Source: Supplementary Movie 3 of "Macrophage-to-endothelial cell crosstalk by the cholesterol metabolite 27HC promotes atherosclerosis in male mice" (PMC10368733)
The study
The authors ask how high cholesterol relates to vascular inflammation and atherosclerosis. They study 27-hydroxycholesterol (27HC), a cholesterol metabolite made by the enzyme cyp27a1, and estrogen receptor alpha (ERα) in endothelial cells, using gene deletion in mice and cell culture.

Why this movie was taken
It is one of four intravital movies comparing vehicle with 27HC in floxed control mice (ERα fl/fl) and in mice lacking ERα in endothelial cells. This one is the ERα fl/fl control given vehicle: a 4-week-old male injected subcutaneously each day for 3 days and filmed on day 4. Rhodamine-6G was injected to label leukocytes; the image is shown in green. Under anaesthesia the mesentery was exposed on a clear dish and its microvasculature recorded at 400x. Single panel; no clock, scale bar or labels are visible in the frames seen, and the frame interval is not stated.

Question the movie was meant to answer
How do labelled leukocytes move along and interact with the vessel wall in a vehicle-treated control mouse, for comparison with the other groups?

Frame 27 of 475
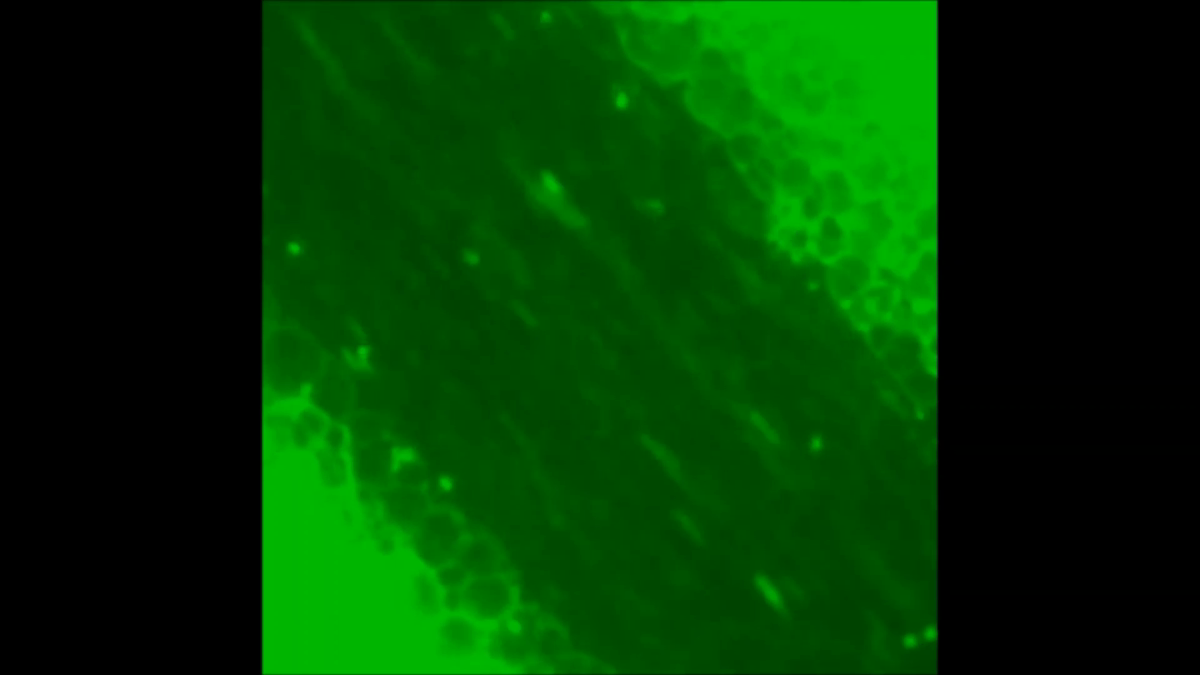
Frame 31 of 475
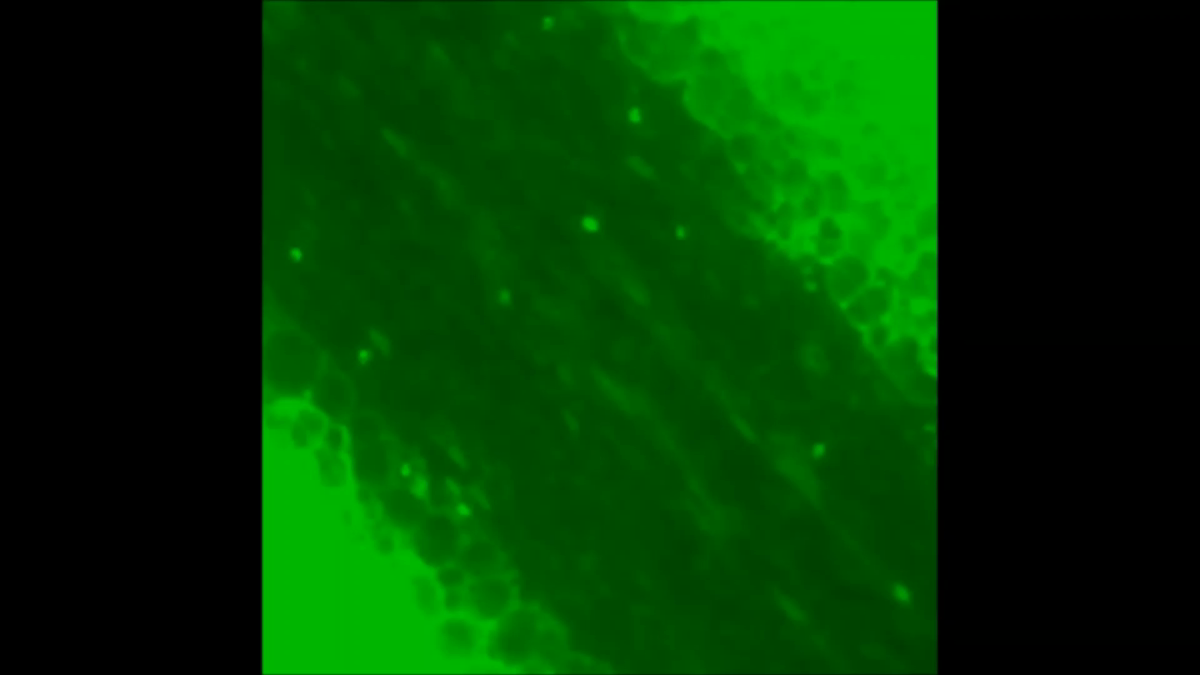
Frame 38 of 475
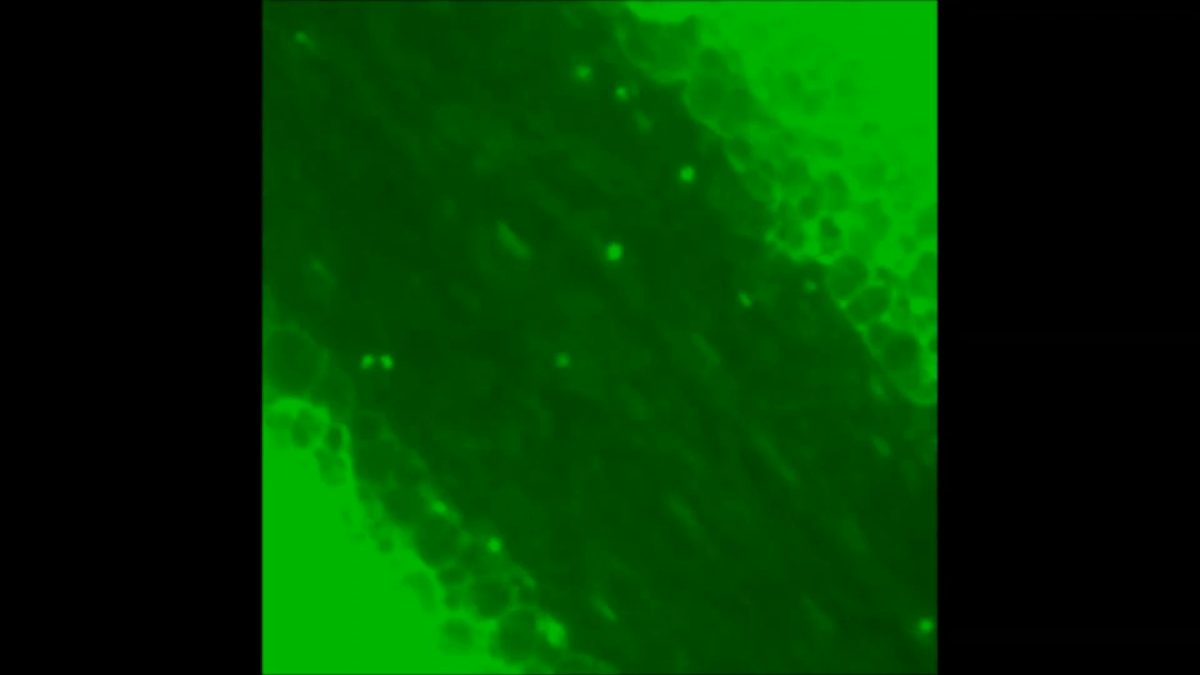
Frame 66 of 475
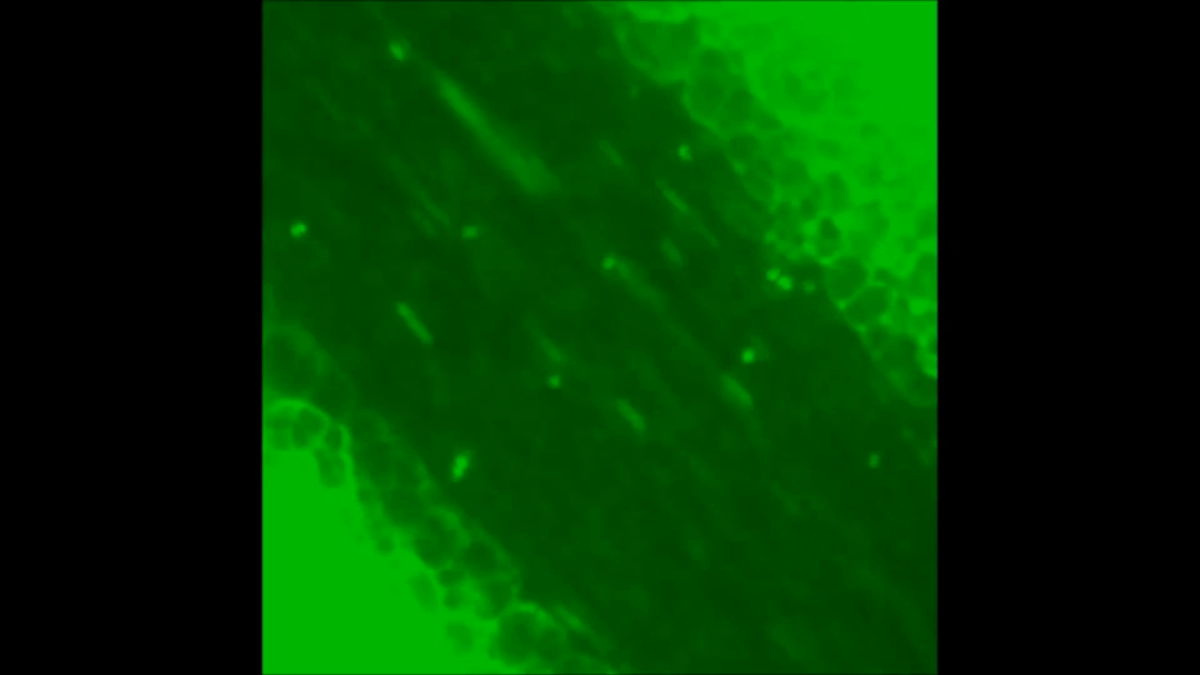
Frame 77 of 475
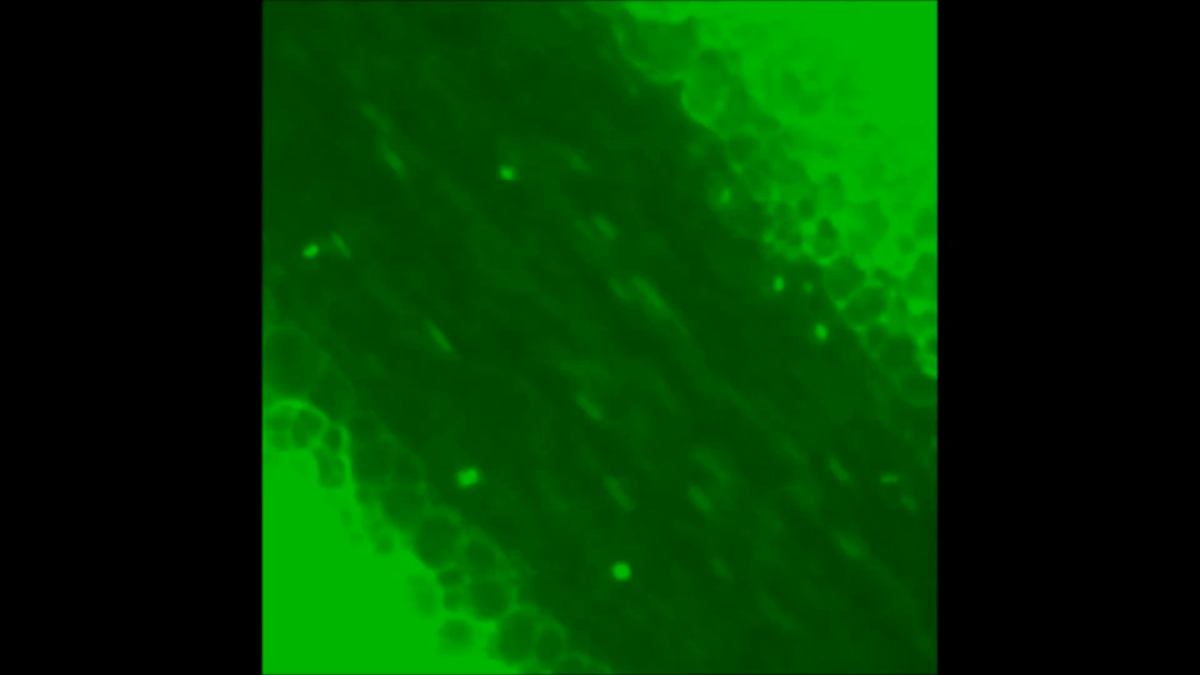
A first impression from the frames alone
A cell-sized docking site beside the fixed spot holds different leukocytes in turn. Seen: compact leukocytes occupy almost the same place just upstream of the fixed spot at frames 21, 62-77 and 124. From 62 to 72 one cell hardly moves there while a second closes in and touches it. After the pair separates, one cell is still at or very near the same position at 77, which may be the follower taking over the place. Another cell sits against the fixed spot at 83-93. Known: adherent leukocytes can help capture later ones, and selectin display along venules is patchy. Inference: the fixed spot could be an adherent or perivascular leukocyte that marks or conditions a sticky endothelial patch, or that disturbs local flow. The notes treat the fixed spot only as the one stationary signal and do not link it to holding nearby.

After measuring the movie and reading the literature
White cells slow at one wall spot
Three rolling white blood cells slowed down in turn at nearly the same place beside a fixed bright dot in one mouse vessel, but cells also slowed repeatedly at other places, so whether the dot matters is untested.

The test the dot claim needs, many fixed dots against matched dot-free wall, cannot be run on one dot. So the role of the dot stays open.

What is seen is a real succession. One bright leukocyte brakes into the site at frame 53 and creeps about 20 px over twenty frames. A second arrives behind it at 63 and touches it. The first jumps away at 74-75 and the second creeps through the same place until 82. A third slows there at 124-131. That is 3 holding cells against about 20 brief detections around the site, and no bright cell is held after 131. Two details were wrong: frame 21 is a brief pass, and the cell at 86-93 is another, dim cell nearer the fat. The holders roll slowly; they do not arrest.

The first reader's own criterion, dwell against tracks shifted along the vessel, came out in its favour: 43 against 12 cell-frames, p=0.0075. I discount it because the site was chosen by eye, the two long visits overlap, fast passers were not tracked, and several other rollers were slow at that time.

The dot may not be needed. In this vessel slow episodes of different cells, well apart in time, coincide 48 times against 19 +/- 4 by chance (84 episodes, 63 of 225 tracks), and removing the dock leaves 43 against 14. Several other places have four slow visits. Against my reading, none of those has two visits as long as the dock's, and dwell falls off sharply on approaching the dot. Cells overlap the dot in projection and carry on, so a solid obstacle in the rolling plane is unlikely, though depth is unknown.

My preferred account is stop-and-go rolling over a wall with several slow places, about 65%. The cause, whether adhesive patches, wall shape or shear, is untested. Uneven detectability along the vessel was not excluded. Other movies give little support: Movie 6 weakly yes, Movies 2 and 4 not above chance, Movie 5 too few cells, Movie 1 unreliable.

The paper gives group mean velocity only, in the parts opened; Fig. 1s,t and Supplementary Fig. 3e were not opened. Adhesion and exit hotspots, including beside perivascular mast cells, are published. The deciding experiment is longer recording with endothelium and adhesion molecules stained, over many fixed dots and matched bare wall.

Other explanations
1. The fixed dot conditions or marks a sticky patch, or disturbs local flow (about 12%). For: the reader's own shuffle test came out in its favour (p=0.0075); dwell peaks 13-29 px upstream of the dot and is ordinary level with it and beyond; two dim cells also slow near (790,268) in 86-92 and 133-140. Against: one dot; repeated slow places elsewhere; bright cells held only in 53-131 while the dot keeps its brightness to 359 (129-132), with about 20 brief passes. As a solid obstacle it is unlikely, since cells overlap it in projection and continue (20, 33, 95, 144, 192, 244), but depth is unknown.
2. Field-wide slow rolling, A holding up B, and chance (about 18%). For: mover median low in 61-80; A and B touch in 63-74. Against: B creeps 8 more frames after A leaves, C slows alone, A is slower than the other slow rollers.
3. Artefact of tracking, drift or uneven detectability (about 5%). Drift spans about 9 px at the upper fat, no frames before 360 are duplicated, and the creep is visible in raw frames; detectability along lanes was not tested.

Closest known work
Nearest: PMC9672103 (opened passages). Perivascular mast cells mark hotspots where more than 3 neutrophils in succession exit. Same: successive leukocytes use one place near a perivascular cell. Differs: abluminal exit in TNF-inflamed cremaster, not slow rolling on the lumen side.
PMC10503216 (opened passages): non-random exit hotspots; high-ICAM1 endothelial cells match neutrophil adhesion hotspots. Differs: exit and adhesion, cell culture.
PMC8230032 (opened passages): bonds slow or stop rolling cells; Kunkel 1998 on secondary capture appears only in its references.
PMC5768177 (opened passages): ICAM-1 adhesiveness, no site map.
Left as new: only that slow rolling in this one vehicle-treated vessel recurs at particular places. From memory, older work on local rolling velocity (Goetz; Kim and Sarelius) may already cover this; not found in the searches, so not checked.

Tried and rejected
Phase-correlation drift check reported almost none; median images and block matching showed real drift and replaced it. Pixel-change energy did not show the slow period, so slowing is of tracked rollers, not proven for blood flow. The first multi-movie run timed out before Movies 1 and 4, rerun in a check. Movie 1 clustering not relied on. Docking at frame 21 rejected. The spot as the third holder's contact at 83-93 rejected.

